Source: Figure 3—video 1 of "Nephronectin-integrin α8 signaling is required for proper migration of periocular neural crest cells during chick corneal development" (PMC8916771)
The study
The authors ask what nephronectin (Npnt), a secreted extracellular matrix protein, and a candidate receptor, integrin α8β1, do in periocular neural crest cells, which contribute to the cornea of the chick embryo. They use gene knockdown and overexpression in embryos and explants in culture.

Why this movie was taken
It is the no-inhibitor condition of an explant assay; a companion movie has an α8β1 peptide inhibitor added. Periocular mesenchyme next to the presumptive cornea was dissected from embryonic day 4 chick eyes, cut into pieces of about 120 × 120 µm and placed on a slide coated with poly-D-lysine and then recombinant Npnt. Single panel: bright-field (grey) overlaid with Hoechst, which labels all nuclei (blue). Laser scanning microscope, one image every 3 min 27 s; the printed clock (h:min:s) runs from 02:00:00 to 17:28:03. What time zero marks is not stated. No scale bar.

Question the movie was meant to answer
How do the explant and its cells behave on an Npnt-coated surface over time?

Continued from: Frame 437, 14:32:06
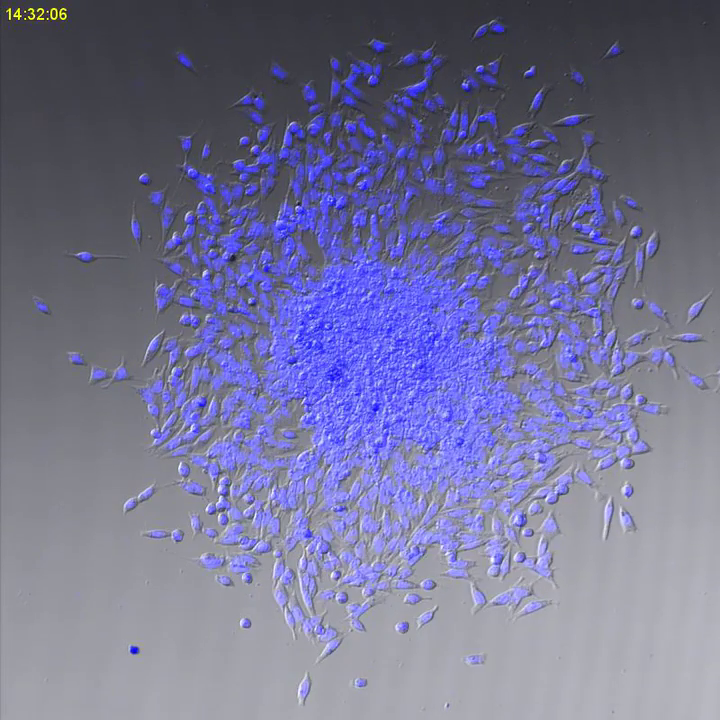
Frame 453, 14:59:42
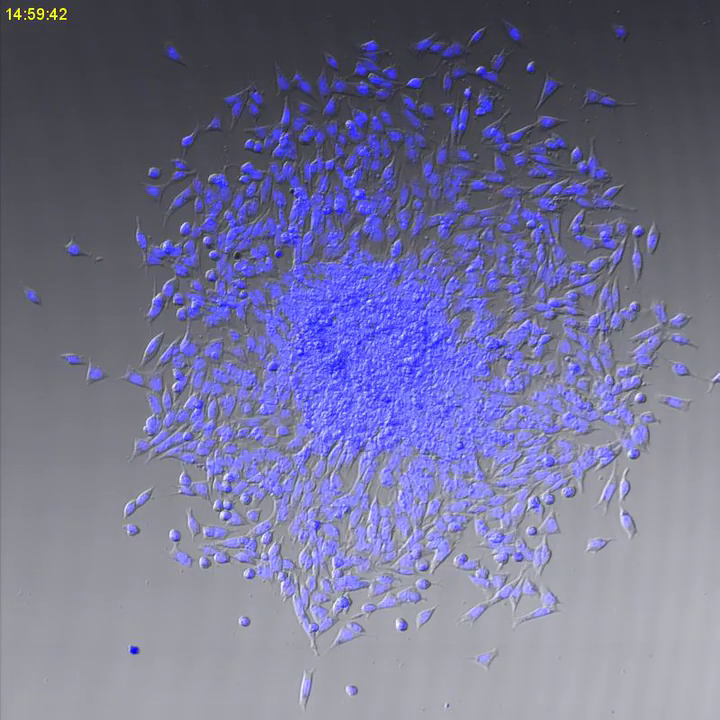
The periocular cells are renewing their front through adhesion, release and re-spreading, with little net advance. The long left spindle moves outward by about a nuclear diameter and has lost its long trailing process by 14:59:42, leaving a small fragment behind. This is probably rear adhesion release with a scrap of membrane torn off, as seen in other crawling cells.

Other pioneers give ground: one right-hand leader pulls back toward its neighbours after about 14:46, and one of the left group rejoins the margin. At lower right, a margin cell's process reaches the tip of a spindle at about 14:36 and the cell settles there by 14:39; by 14:42 that spindle has let go, rounded and moved nearly two nuclear diameters away. So prompt a retreat after contact fits contact inhibition of locomotion, though one collision cannot establish it. The once rounded recruit beside them elongates into a spindle, showing that rounding can be reversible. A free lower cell also spreads into a triangle with little displacement, so spreading alone does not ensure migration.

The core's upper-left shoulder and lower-left gap largely refill with little change in its area, as expected of local rearrangement. Radially stretched cells still border its lower edge, consistent with continued outward traction.

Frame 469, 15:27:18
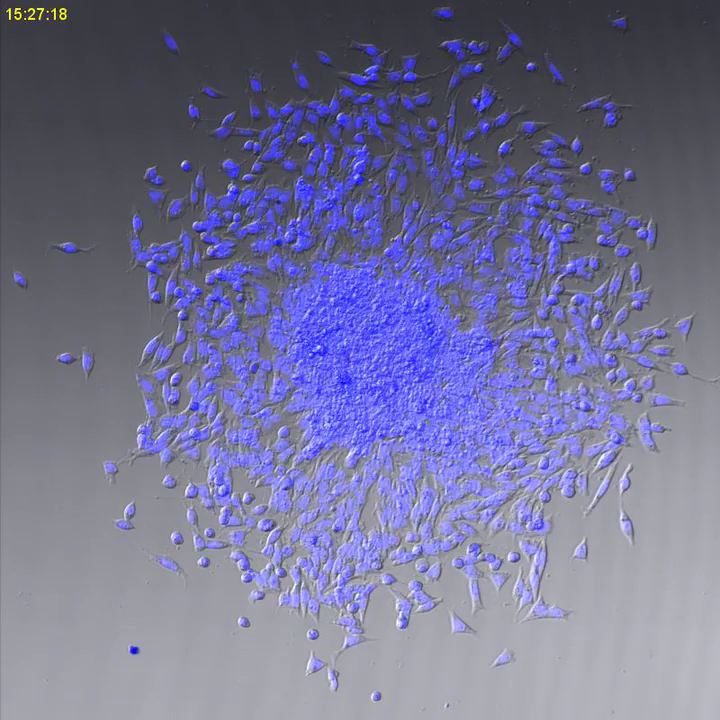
The packed core now draws in by a clear step: its area falls by roughly a sixth, mostly between about 14:56 and 15:20. Its upper-right shoulder has drawn back by 15:06, leaving a gap that persists while the core's upper outline stays rounded. So fast a change with no matching outflow fits a brief contraction or tear of the cohesive tissue better than steady cell departure, though cells keep leaving its edge.

At the front, gains outnumber retreats. An upper-left pioneer crawls outward fairly steadily by one to two nuclear diameters, and a cell leaves the lower-left margin, mainly after 15:13. The cell at the right field edge leaves view; a neighbour now bears a long thin process pointing the same way, either a probing extension or a tether.

Below, the pointed margin tip breaks up, and the free spindle shortens into a rounded cell close to it by 15:10. A cell from the tip then elongates, crawls down to it by about 15:17 and passes beyond it, so the second cell there is a margin recruit, not a daughter. The rounded cell nearby shifts about two diameters without spreading, again probably drifting.

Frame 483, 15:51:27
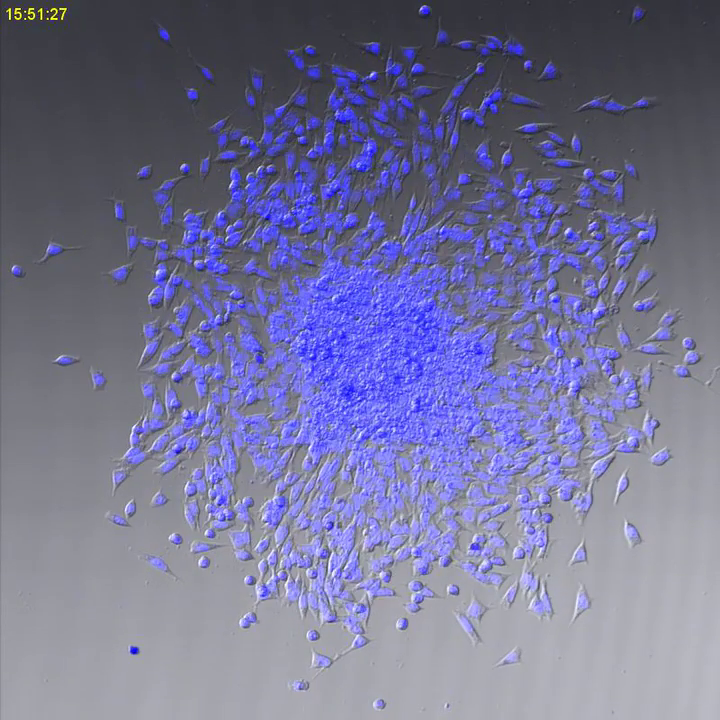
The periocular cells are converting contacts into separation. At lower right, two cells joined by a long thin process part, leaving two short spindles, the outer one slightly farther out; probably the process lost its grip and was withdrawn. On the upper right, a compact group draws out into a chain of three reaching outward. On the far left, one pioneer gains about a nuclear diameter while another shortens and turns back toward the explant.

Other cells come together. At the right margin a rounded neighbour moves out to the triangular leader and touches it by about 15:41; the leader then rounds too, so that by 15:48 two rounded, touching cells stand where one did. This is recruitment followed by loss of spreading, not division. At the lowest edge, the free spindle stays tied to a triangular cell by a long thin process while its body rounds and looks bilobed by 15:51. That is how a cell retracting on a remaining tether would look, though mitotic rounding is not excluded.

The nearby process at the right field edge is now bent, so it no longer looks like a taut tether. The core keeps its reduced size, and spindles fan from its upper right edge, consistent with outward traction. I see no renewed contraction.

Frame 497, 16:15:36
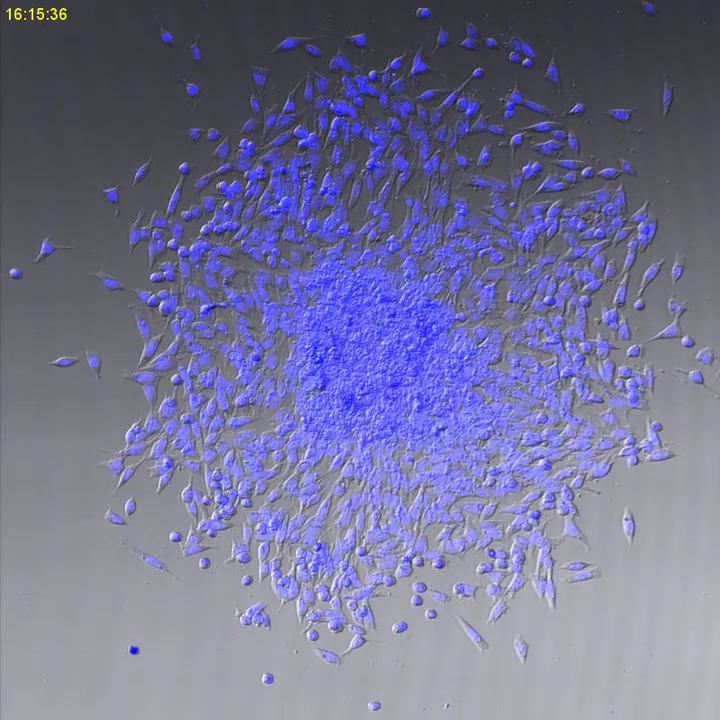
The periocular cells are completing separations at the front while the core's edge loosens. On the upper right, the chain of three breaks by 15:58. Its outer member rounds and moves outward as it comes free, then re-spreads as a short spindle within a few minutes. The link was transient and the freed cell could hold the coating alone.

At the right margin, one of the two rounded cells spreads and moves outward by about a nuclear diameter while the other stays round, so two cells that rounded together recover at different rates. The lowest free cell loses its tether, drifts about two nuclear diameters sideways, mostly by 16:05, and remains a single rounded body, so it was not dividing.

Several left and upper-left pioneers gain ground, one changing from rounded to spindle-shaped, whereas lower-right cells draw back toward the margin. The core's upper-left shoulder recedes slightly and its right lobe loosens, but its overall area rises a little, so this is relaxation and local rearrangement rather than net erosion. Radially aligned spindles lie above it, so outward departure is probable there.

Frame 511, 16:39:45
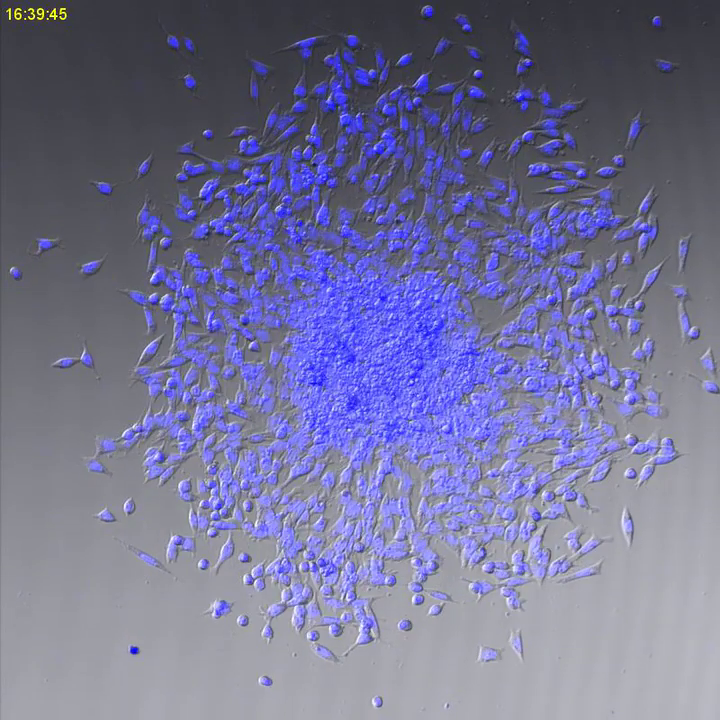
The periocular cells are still leaving, now as a small cluster as well as singly. At the lower left, a compact group of Hoechst-positive cells pulls away from the margin, mostly by 16:33, and ends about two to three nuclear diameters along it. Mutual adhesion probably keeps them together while edge cells grip the coating. On the left flank, one cell releases its link to the margin and moves outward while another takes its place at the border.

Freed cells also meet again. Two far-left pioneers touch from about 16:33, and two upper-left ones come to lie side by side by 16:40. Both pairs are still together at the end of the interval, whereas some earlier meetings ended within minutes, so repulsion on contact is not uniform. A long lower spindle moves outward, then shortens into a broad, polygonal cell after about 16:33, probably losing polarity.

The core tightens again: its area falls by about a seventh, its upper-right corner fills out, its outline becomes rounder, and a gap opens just beyond its right side. With no matching burst of departures, contraction or compaction of the cohesive centre is the simpler reading. Radial spindles still fan from its lower edge, consistent with continued supply.

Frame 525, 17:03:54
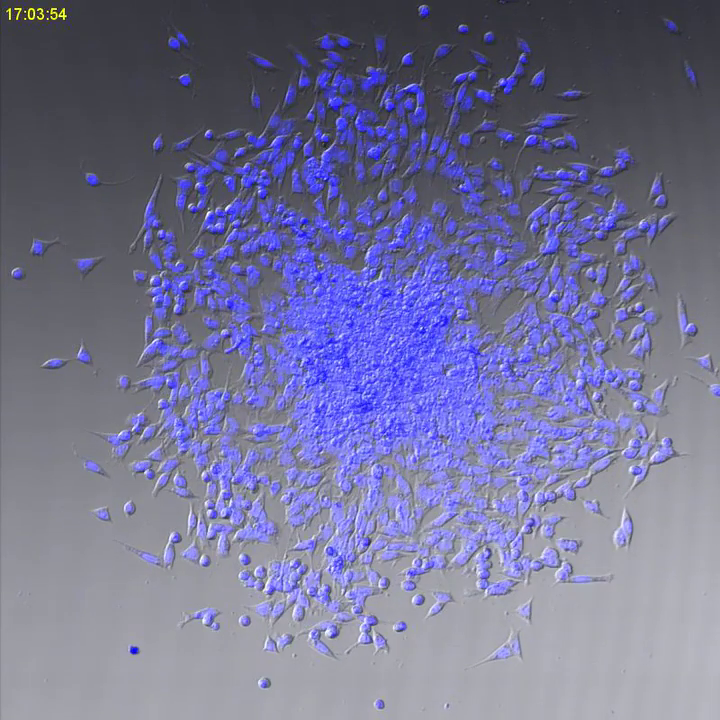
The periocular cells are separating after contact, while the core again yields locally. The two far-left pioneers stay joined for about twenty minutes, until roughly 16:53, and then stand apart, each having backed off by only about half a nuclear diameter. This is compatible with slow contact repulsion, although chance crawling could do the same, and the upper-left pair is still close. In frog neural crest, migratory cells that collide move apart, whereas premigratory cells remain joined (PMC4552721). Below the upper-left pair, another free cell advances by about a nuclear diameter, leaving a long, thin curved process behind it, probably a rear adhesion slow to let go, while its neighbour ends up closer to the margin.

The lower-left cluster loosens and sends out processes, so its cohesion was temporary. At the lowest edge, one free cell is now drawn out with a long process while another lies nearer the margin, showing renewed polarity if the former polygonal cell is the elongated one.

A notch opens in the core's upper edge by about 16:53 and is still there at 17:03, and gaps widen at its upper left and upper right, crossed by stretched cells. The rounding I described was brief; outward traction or local contraction could each cause this.

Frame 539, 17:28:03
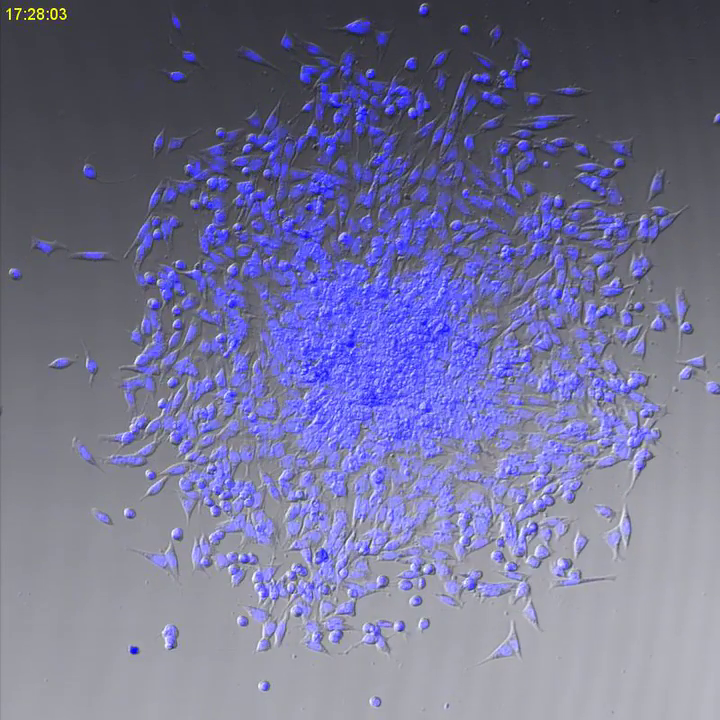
The periocular cells are still separating at the front, while the core's edge partly closes again. The upper-left pair splits by about 17:14, after some half an hour side by side: one cell moves outward by about a nuclear diameter, the other back toward a third pioneer. Together with the far-left pair this fits slow repulsion after contact, without excluding chance. Beyond the upper-right margin, two free spindles round up in turn; one jumps about three nuclear diameters to the field edge by 17:18 and stays round there, and the other rounds by 17:25 and is gone from view at the end. Such displacement without spreading suggests loss of grip and drift rather than crawling.

The lower-left cluster moves about two nuclear diameters farther from the margin, mostly by 17:14, extends a process, then rounds into a compact, bilobed body. It has probably lost grip while its cells still cohere. The far-left triangular cell stretches into a spindle with little displacement.

The core's upper notch fills and its upper-right gap narrows; relaxation or local cell rearrangement would fit. At the end, a packed reserve remains inside a broad dispersing layer. These cells can sustain migration on this coating, but this movie cannot tell whether they need α8β1.

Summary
Periocular mesenchyme cells leave a packed explant by gripping the Npnt/poly-D-lysine surface, extending processes and pulling themselves outward, probably through actin-based traction and cycles of adhesion and release. At 02:00 the tissue is already attached, with a thin, ragged rim. By 04:07 the nuclear field covers about twice the area, too fast for proliferation to be the main cause. The rim advances as a loose collective, then from about 05:30 to 08:02 spindle-shaped and stellate cells begin to pull ahead. Some break contact completely by 08:50, and by 10:24 individuals leave on several flanks.

The front slows progressively, and from about 12:45 its connected part gains little. Leaders advance, stall, retreat and sometimes rejoin the margin, while cells behind them spread apart. The packed core itself spreads until about 10:00, then loses roughly a third of its area in steps, with partial recoveries. A reserve remains at 17:28, inside a broad layer of separate, often elongated cells. The clearest candidate divisions, followed closely, were neighbouring cells arriving from the margin, so no division is established.

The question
On Npnt the explant stays attached, spreads in all directions and disperses into migrating mesenchymal cells for over 15 hours. The movie answers this descriptive question clearly: 02:00 shows the compact start, 08:02 the collective rim with its first pioneers, and 12:45 and 17:28 wide dispersal around a surviving core.

It answers only partly how Npnt contributes. Poly-D-lysine alone, serum or matrix secreted by the cells could also support adhesion, and there is no uncoated condition here. In the companion inhibitor movie, an explant with about half the starting nuclear area also spreads and disperses. Its front advances about as far in 15 hours (roughly 17 to 18 nuclear diameters in both), but its nuclear field grows about threefold rather than fivefold, and its core rounds into a compact ball. That single, smaller explant does not show an absolute need for α8β1; a partial effect needs replicates matched for size. Hoechst does not establish that every migrating cell is neural crest-derived.

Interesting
1. Contacts between freed cells end at very different speeds. Two pairs part within minutes (13:06 to 13:13), and a spindle retreats soon after being touched (14:36 to 14:42). Far-left and upper-left pairs stay together for about 20 and 30 minutes (from 16:33 and 16:40), and others remain side by side longer. This could be contact inhibition of locomotion that weakens late or varies with cell state. Confidence is low: few pairs, and chance is possible. Test by tracking many collisions against simulated random encounters, with N-cadherin or Rho-kinase inhibited.

2. Rounded cells accumulate in the outer layer as the front slows: only a handful before 09:30, about 15 at 11:15 and about 40 by 15:27, then a plateau. Mitosis, weak adhesion, or damage from repeated Hoechst excitation could each cause this. Several drift without spreading and some re-spread, which favours weak adhesion for those. I am confident of the increase, not its cause. Test with phospho-histone H3 and cleaved caspase-3 staining, and with unstained, sparsely imaged controls.

3. The core shrinks in steps, losing about a sixth of its area at 11:12 to 11:40 and again at 14:53 to 15:34, then partly recovers. Intermittent contraction may compete with outward traction. Confidence is moderate for the steps and low for their cause. Test with traction-force imaging, a myosin reporter and blebbistatin, tracking sparsely labelled core cells to separate contraction from departure.

